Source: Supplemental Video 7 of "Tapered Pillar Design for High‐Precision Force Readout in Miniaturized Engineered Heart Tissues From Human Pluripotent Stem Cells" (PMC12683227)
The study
The authors mix human iPSC-derived cardiomyocytes (70%), cardiac fibroblasts (15%) and endothelial cells (15%), all from one line, in a collagen/Matrigel gel. Each 2 µL tissue forms around two flexible PDMS pillars in a 96-well plate. They compare straight (90°) and tapered (75°, 80°) pillars, and tapered pillars of different stiffness (10 to 16 N/m).

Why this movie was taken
It appears to be a contraction-assay recording, used to track pillar displacement and calculate force. It is a single transmitted-light view along the pillar axis: opaque tissue around two transparent pillars, seen as bright rectangles. No fluorescent marker is described for these recordings; the yellow-red colour is not explained. Assays were on day 7, 10 or 14 at 37 °C, either unstimulated or electrically paced (1 or 2 Hz). The caption does not give this movie's pillar angle, stiffness, day or pacing. Methods state 10 s at 100 frames per second, which fits the 1001 frames. No scale bar.

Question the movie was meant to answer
Do the tissue and pillars move during the recording and, if so, how much, how fast and with what rhythm?

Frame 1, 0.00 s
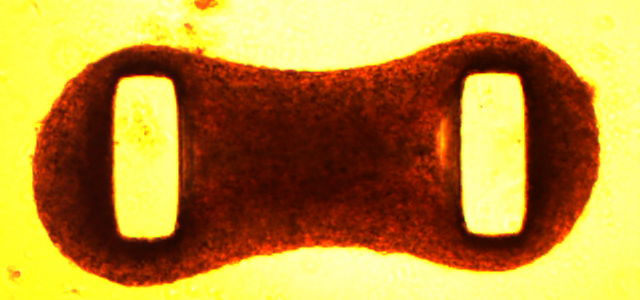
The cells have compacted their gel into a single strip of engineered human heart muscle, anchored around two flexible PDMS pillars. The tissue is dense and opaque, with a narrowed waist between the pillars and a continuous collar around each. In similar tissues, fibroblasts and cardiomyocytes pull collagen inward while the pillars resist shortening; this builds resting tension and tends to align cardiomyocytes along the long axis. The concave sides fit that history, although individual cells and sarcomeres cannot be resolved here.

In a working tissue, an action potential spreads through gap junctions, calcium enters and triggers further release from the sarcoplasmic reticulum, and myosin pulls on actin. The strip shortens and draws the pillars together; as calcium is pumped away, the bent pillars help stretch it back. Pillar displacement multiplied by stiffness therefore gives force, and its timing gives rate and rhythm, whether the beat is spontaneous or paced.

The tissue is now intact and seated on both pillars, with no visible tear or detachment. The bright slit beside one pillar is probably light passing the pillar's flank or a small gap, so I would not read it as damage. One frame cannot tell whether the muscle is relaxed or mid-contraction; pillar spacing in later frames must show that.

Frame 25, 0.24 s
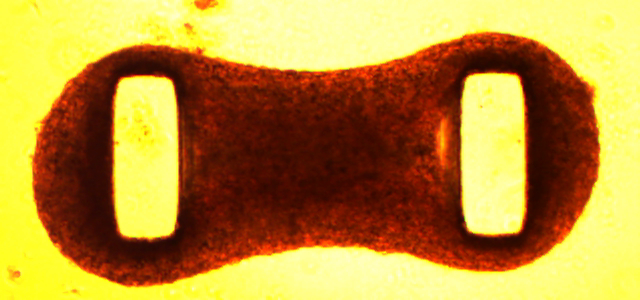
The muscle strip holds still for this quarter second: the spacing between the pillars, the waist and the fine texture of the tissue stay the same, with no shortening or recoil above the flicker between frames. Engineered human heart tissues typically take a few tenths of a second to contract and relax, so a strip caught mid-twitch should have moved visibly by now. The tissue is therefore probably at rest between beats, with cytosolic calcium low, few myosin heads cycling on actin, and the pillars bearing only its steady resting tension.

The stillness alone does not prove diastole. A tissue that is not beating, one held in sustained contracture, or one whose twitches are too small to see would look the same here. A pause this short fits either spontaneous beating or pacing at 1 or 2 Hz, so rhythm remains open until a first contraction appears.

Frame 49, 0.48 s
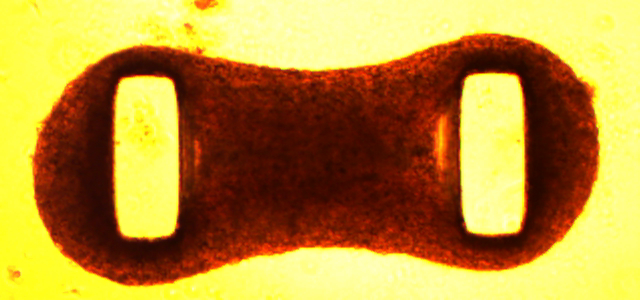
The muscle strip has probably begun its first contraction, a small one. From about 0.29 s the cell-dense tissue beside each pillar draws toward the middle, roughly twice as far as the pillars themselves lean: the pillar centres approach by only 0.4% of their spacing. The slits brighten and lengthen in step, so shortening muscle loads both ends together. The waist widens by about 1%, as expected if the tissue keeps its volume while it shortens.

The first thing to move is the strip's line. Within about 0.05 s the tissue between the pillars jerks sideways, across its long axis, before the pillars have bent much; by 0.48 s its middle is almost back in line. Uneven tension across the width, or anchors slightly off the line of pull, could cause this.

Three-quarters of the pillar movement is done by 0.4 s and nearly all by 0.48 s, with no relaxation yet. Cytosolic calcium is presumably raised, with cross-bridges still bearing load. The slits probably brighten because tissue draws away from the pillars' inner faces, or because bending redirects light; neither requires tearing. One onset cannot give a rhythm.

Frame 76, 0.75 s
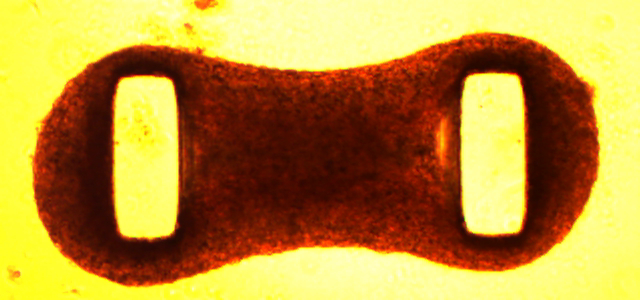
The muscle strip reaches its peak shortening near 0.53 s, holds most of it until about 0.63 s, then relaxes quickly. By 0.75 s the pillars have recovered nearly four-fifths of their movement, the slits have shortened and dimmed, and the cell-dense tissue beside the pillars has slipped back. The strip's middle lags: its waist has lost less than half of the extra width it gained. Reversal at both ends makes one-way drift or tearing unlikely and strengthens the reading of a beat.

Calcium is probably now being pumped back into the sarcoplasmic reticulum by SERCA and exported by sodium-calcium exchange, so cross-bridges detach and the bent pillars re-stretch the strip. The pillars took a little over 0.2 s to reach their peak and stayed within a tenth of it for about 0.2 s, so this is a rounded crest. A long human action potential sustaining calcium could explain its breadth. Other human heart tissues on pillars peak in about 0.17 s and relax in about 0.24 s [PMC10828555], so the time course is ordinary. Rhythm awaits a second beat.

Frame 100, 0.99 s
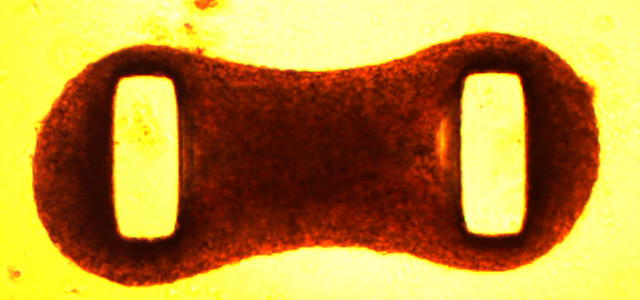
The muscle strip finishes relaxing and then rests, and its middle finishes last. The pillars are back to within about 5% of their rest position by 0.8 s, and the tissue beside them has settled, though one slit stays very slightly brighter. The waist still carries more than half of its extra width at 0.75 s; it narrows through this interval and is nearly at its resting width by about 0.9 s. The outer collars ease outward over the same time.

A late, slow tail in the middle of the strip would fit the last calcium being cleared and the last cross-bridges detaching, or collagen and cells creeping back viscoelastically after the pillars have recoiled. Movement this small cannot separate these causes.

No second contraction begins. With the first onset near 0.3 s, a tissue following 2 Hz pacing beat for beat should have contracted again by about 0.8 s, so that rhythm now looks unlikely. Pacing at 1 Hz, which predicts a beat near 1.3 s, or a slower spontaneous rhythm both remain possible.

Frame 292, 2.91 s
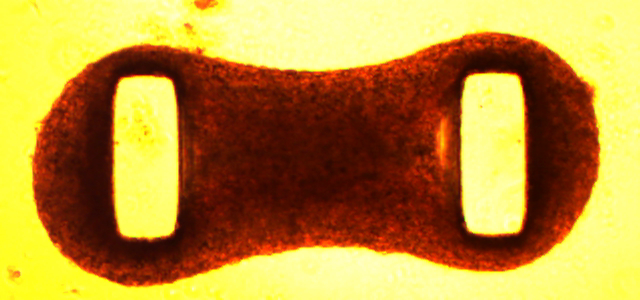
The muscle strip beats twice, with onsets near 1.30 and 2.30 s, and returns each time to the same resting state. Each beat repeats the first in course: the tissue jerks briefly sideways and draws toward the middle, the slits brighten, and the pillars lean in over about 0.2 s. Shortening crests near 1.53 and 2.53 s, then falls to half by 1.70 and 2.70 s. The excursion matches the first to within about 1%, so the earlier event was a beat and not drift.

The three onsets so far are 1.00 s apart, which makes the rate 1 Hz and rules out 0.5 Hz. That is what 1 Hz pacing would give, but regularity over three beats cannot by itself separate a stimulus from steady spontaneous firing.

Pillar spacing and waist between beats match those before the first, so resting tension holds steady. Calcium is probably cleared well enough in each cycle for cross-bridges to detach and the pillars to restore length.

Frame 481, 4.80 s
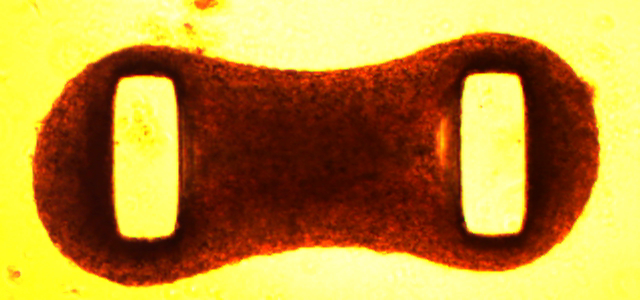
The muscle strip contracts twice more, with onsets near 3.30 and 4.30 s, and relaxes with no visible change in how it works. In each beat the tissue beside both pillars moves toward the middle and the slits brighten. The pillars crest near 3.53 and 4.53 s, recoil to half by 3.70 and 4.70 s, and are almost back at rest by 4.80 s. Shortening and release are about equally fast at the pillars, each taking about 0.15 s for the main part of the movement.

The onsets again fall 1.00 s after one another, so the 1 Hz rhythm continues with no beat skipped. The size of the excursion stays within about 1% of the earlier beats. Since the same pillars carry the load, the force per beat is equally constant, which suggests that each beat releases and clears a similar amount of calcium.

Pillar spacing and waist at rest are unchanged from earlier, giving no sign of slippage, building contracture or a weakening twitch.

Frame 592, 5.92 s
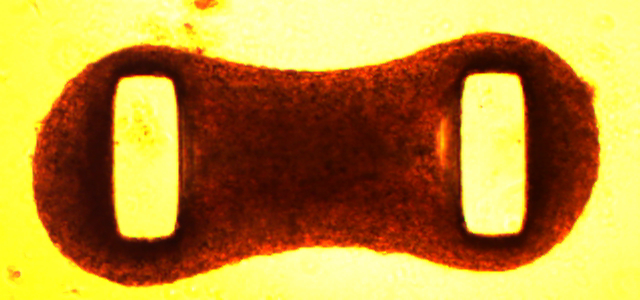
The muscle strip beats once more, with its onset near 5.30 s, and follows the same course: the tissue beside both pillars draws toward the middle, the slits brighten, and the pillars crest near 5.53 s and recoil to half by 5.70 s. By 5.92 s pillars and waist are back at rest.

Six beats have now come 1.00 s apart, each interval within a few milliseconds of the mean. Spontaneously beating clusters of human iPSC cardiomyocytes vary far more, by about 3% from beat to beat [PMC6773847]. Such a clocklike rhythm, exactly at one of the rates the authors used for pacing, makes electrical pacing at 1 Hz much the likelier cause, although no stimulus marker is visible.

If so, the cardiomyocytes capture every pulse. A cycle of 1 s leaves nearly half a second of rest at the pillars, probably enough time to clear calcium and restore length, and resting tension does not build up.

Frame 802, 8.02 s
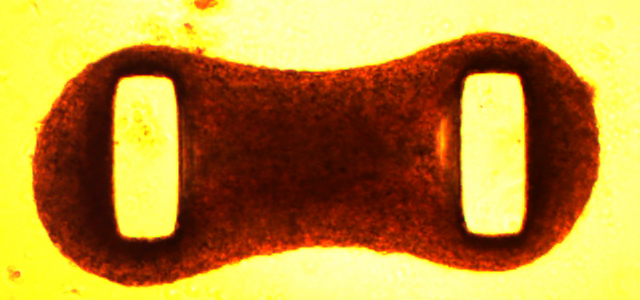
The muscle strip beats twice more on schedule, with onsets near 6.30 and 7.30 s, and returns to the same resting state. In the second, it rests through 7.28 s, the tissue beside both pillars then draws toward the middle as the slits brighten, shortening crests near 7.53 s, and the pillars are nearly relaxed by 7.77 s. The waist takes slightly longer to narrow, as in the first beat.

Eight beats have now started 1.00 s apart without a skipped or extra one, as expected if each pacing pulse captures the whole tissue.

The pillars' excursion stays within about 1% from beat to beat and shows no large-small alternation, and pillar spacing and waist at rest are unchanged. Calcium release and clearance are therefore probably balanced in each cycle, with no fatigue or rising resting tension over these seconds.

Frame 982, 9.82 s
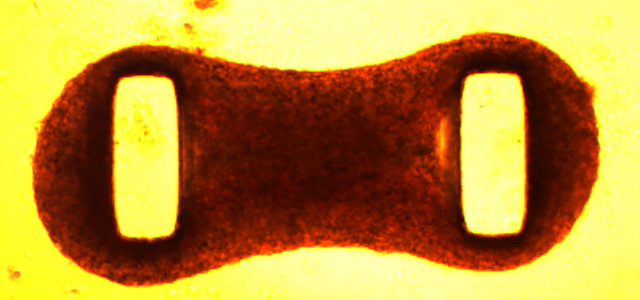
The muscle strip completes two more beats of the same kind, with onsets near 8.30 and 9.30 s. In each, the tissue beside the pillars draws toward the middle and the slits brighten; shortening crests near 8.53 and 9.53 s and is half released by 8.70 and 9.70 s. By 9.82 s the pillars are within about 5% of rest, while the waist still carries a little of its extra width.

These are the ninth and tenth beats, and the intervals remain 1.00 s. The cardiomyocytes fire together at 1 Hz, most likely paced.

Pillar spacing, waist and resting texture between beats match earlier rests, and the pillar excursion is as large as in the first beat, so each release of calcium is probably cleared before the next. The excursion is only about 0.4% of the distance between the pillars, and without a scale or known pillar stiffness its force cannot be calculated here.

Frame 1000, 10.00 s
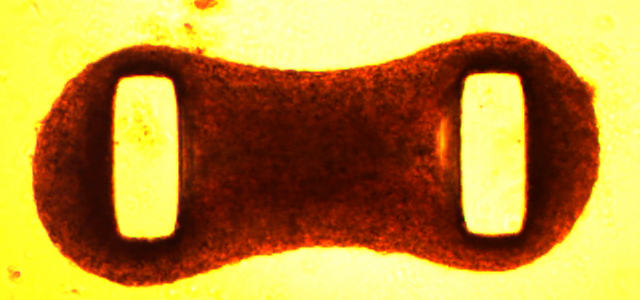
The muscle strip settles to rest as the recording ends. From 9.82 to 10.00 s the pillar spacing and slits barely change, and the waist loses the last of the width it gained in the beat, so the tissue is completing its slow tail of relaxation. Cytosolic calcium is probably low again, with few cross-bridges cycling and the pillars carrying mainly resting tension.

No new contraction was due: with the last onset near 9.3 s, a 1 Hz rhythm predicts the next near 10.3 s, so this pause fits that rhythm without testing it further. The recording holds ten beats, alike in size and course to within about 1%. The tissue and pillars do move, but only slightly. Whether the small excursion reflects weak contraction or stiff pillars cannot be decided here; electrical pacing is the best explanation of the clocklike rhythm.

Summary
The cardiomyocytes work as one muscle, pulling a compacted collagen strip against two flexible pillars that load it and help stretch it back. In this type of tissue, action potentials spread through gap junctions and calcium release drives cross-bridges; neither is visible here.

The strip beats ten times, with onsets near 0.3, 1.3, 2.3 s and so on to 9.3 s. Each beat starts with a brief sideways jerk of the tissue. Tissue beside both pillars then draws toward the middle, the slits brighten, the waist widens by about 1% and the pillars lean inward. Shortening peaks a little over 0.2 s after onset, and the pillars are within about 5% of rest half a second after onset, presumably as calcium is cleared; the waist settles about 0.1 s later.

Pillar spacing between beats is the same at the start and the end, and the excursion varies by only about 1%, so the tissue shows no slippage, fatigue, alternation or building contracture.

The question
The movie answers it clearly for rhythm and speed, and only in relative terms for size. The tissue and pillars move ten times, 1.00 s apart with a beat-to-beat spread of about 1 ms and none skipped. The beat rate is therefore 1 Hz. At the pillars, the main part of shortening takes about 0.14 s and the main part of release about 0.15 s, with about 0.34 s spent above half of the peak. The pillar centres approach by about 0.4% of their spacing. Without scale or pillar stiffness, displacement in micrometres and force cannot be given. Pacing is very likely: spontaneous clusters of human iPSC cardiomyocytes vary by about 3% from beat to beat [PMC6773847], and five other tissues filmed for the same paper also beat at 1.00 s. No stimulus marker confirms it.

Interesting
1. The tissue moves more than the pillars. Beside the inner faces it travels roughly twice as far as each pillar leans, so the tissue between them shortens by nearly 2% while pillar spacing falls by 0.4%. Some shortening is therefore probably taken up locally, and pillar displacement would understate it. I am moderately confident, since the sharp pillar outline may lie at a different depth from the tissue. Side-view imaging or beads in the gel would test it.

2. The whole strip jerks sideways within about 0.05 s of every onset, before the pillars bend much, while debris on the dish stays still. Uneven tension or activation across the width, or off-axis anchoring, could cause it. I am confident of the movement but not of the cause. Fast voltage or calcium imaging would show whether one side fires first.

3. The slits reach a flat plateau by about 0.4 s, but the pillars keep moving until about 0.53 s and trace a rounded crest. The slit brightness therefore probably saturates and is a poor measure of force; a long action potential may still contribute to the breadth of the crest. Confidence is moderate. Simultaneous calcium imaging and fine pillar tracking would separate these.

